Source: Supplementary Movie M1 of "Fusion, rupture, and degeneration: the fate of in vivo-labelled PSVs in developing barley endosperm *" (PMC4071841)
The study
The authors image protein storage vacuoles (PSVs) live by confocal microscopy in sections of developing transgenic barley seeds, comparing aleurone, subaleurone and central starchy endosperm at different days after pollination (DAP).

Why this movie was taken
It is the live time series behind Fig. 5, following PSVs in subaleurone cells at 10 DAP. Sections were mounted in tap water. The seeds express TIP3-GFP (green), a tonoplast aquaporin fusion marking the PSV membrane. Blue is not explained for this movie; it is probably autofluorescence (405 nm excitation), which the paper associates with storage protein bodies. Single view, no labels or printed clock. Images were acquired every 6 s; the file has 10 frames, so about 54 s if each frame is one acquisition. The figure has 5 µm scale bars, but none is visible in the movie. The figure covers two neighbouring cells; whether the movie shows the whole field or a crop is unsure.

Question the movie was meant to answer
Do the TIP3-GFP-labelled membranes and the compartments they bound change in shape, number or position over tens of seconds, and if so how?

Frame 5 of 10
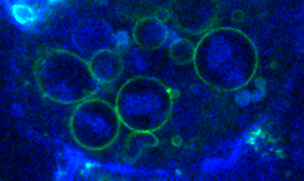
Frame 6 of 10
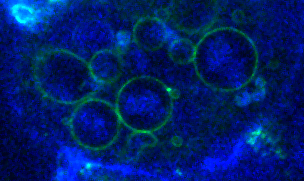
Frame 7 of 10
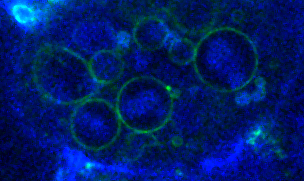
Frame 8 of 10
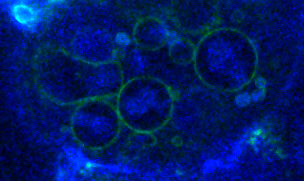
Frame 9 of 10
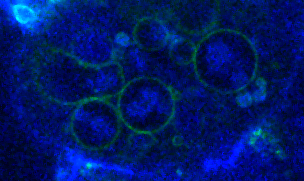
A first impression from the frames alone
Probable whole-PSV fusion within one 6 s interval, giving one lumen. Seen: a continuous TIP3-GFP line separates the two in frame 7. In frames 8-10 it is absent, and one outline covers the left PSV and most of the neighbour's place. Nearby tonoplasts of similar brightness stay visible, so bleaching alone does not explain the loss. Inference: homotypic tonoplast fusion with very fast septum clearance. This shows that PSVs of unequal size can merge directly in subaleurone, increasing size and lowering number. A single plane leaves open that the neighbour left the plane as the left PSV spread.

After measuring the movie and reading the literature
Two storage vacuoles appear to merge within seconds
In one developing barley seed cell, the membrane between two touching protein storage vacuoles of unequal size disappears between two consecutive images and one outline then covers both, which is the very event that the authors report as fusion.

What cannot be tested comes first: this is one event in one cell, in one optical plane, without a luminal marker. Whether the two lumens became one, what caused it and by which machinery are outside what the movie can show.

In this 10 DAP barley subaleurone cell a large protein storage vacuole and a smaller neighbour press together. Through frame 7 a TIP3-GFP septum divides them; in frame 8 it is gone and one waisted outline covers both places. This is real. The septum peak is 96 in frame 7 and frame 8 has no peak above 27, while another vacuole contact fades only from 86 to 74. The lowest barrier between the lumens drops from 43 to 20, against 50 to 40 for a control pair, and cuts through frame 10 agree. There is no splice, drift or uneven bleaching, and two of two usable control rings keep their size.

Fusion is the best reading, at about 80%. The far wall hardly moves, the neighbour's ring does not shrink beforehand, and the combined section does not lose the neighbour's area. Several measurements are weaker or go against it. The lobe sits lower than the old neighbour and the vacuole above moves in. The area step is no larger than the growth already under way. The protein body in the lobe was probably already at the left vacuole's edge in frames 5-7, so it does not mark the neighbour. A neighbour slipping out of plane therefore keeps about 15%.

The finding is not new. The paper is titled for fusion, arrows this pair in Fig. 5a', draws it in Fig. 7, and reports fusion and rupture in more than 20 experiments. Figs 2, S1 and S2 add no time series. The nearest other paper opened, from the same group, shows unequal aleurone vacuoles fusing over 16 min in germinating barley.

One detail is left. Bright puncta lie inside the left vacuole in three of three frames just before the septum goes, in none of four earlier frames, and in none of 30 control lumen-frames at that strength. The paper says vesicles appeared immediately after fusion. Wall folds are not excluded, and spots are stronger afterwards, so this is a lead from one vacuole. By eye, Fig. 5 also skips movie frames 6-7 and seems to show frame 8 twice. A z-stack with a photoactivated luminal marker would settle the main point.

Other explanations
1. Neighbour left the plane while the left PSV spread into its place: about 15%. For: single plane; local displacement; left PSV already spreading in frames 4-7 with a blurred, oblique left edge; the lobe's protein body may have been the left PSV's own. Against: septum gone, right wall nearly unmoved, no change in control rings, no fading or shrinking of the neighbour's ring in frames 5-7 (785, 785, 812 px).
2. Neighbour ruptured and the left PSV filled the space: about 4%. For: rupture is reported in the adjacent cell. Against: no debris or open wall is seen.
3. Bleaching, display loss or splice: about 1%; control contacts, registration and frame differences argue against it.
Separate question, untested: whether cutting, tap water or laser exposure provokes a real fusion. The authors argue against artefact because nearby aleurone PSVs were unaffected in all of >20 experiments.

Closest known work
PMC4071841 (source, opened): the same event and conclusion. Left over: numbers for septum loss and area, and internal puncta seen before the septum goes.
PMC4844346 (opened, same line and group): two aleurone PSVs of different size fuse into a larger one over 16 min, 4 s frames, in germinating barley; other tissue and stage, and whole-process duration rather than septum loss.
PMC5259747 (opened): vacuole fusion by membrane fusion or by embedding in rice aleurone during cell death; other species and stage.
PMC10659295, PMC12716901 (abstracts only): HOPS/SNARE-dependent vacuole fusion in guard cells; mechanism not tested here.

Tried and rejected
Dropped from my first version: 'the neighbour's protein body stays in the right lobe' (a check points to a body already at the left PSV/septum edge) and area conservation as proof of fusion. Green haze as a mixing test: confounded by protein-body green signal (r 0.73-0.89 in the low-left PSV) and out-of-focus membrane. First puncta test: off-centre masks caught the C and R rings; repeated with eroded lumens. C ring radius fit failed. The split of left and neighbour after frame 7 is arbitrary; only the sum is used. Merging of protein bodies cannot be judged: the left one fades (160 to 86). A search for yeast septum-fragment work gave no direct plant match.

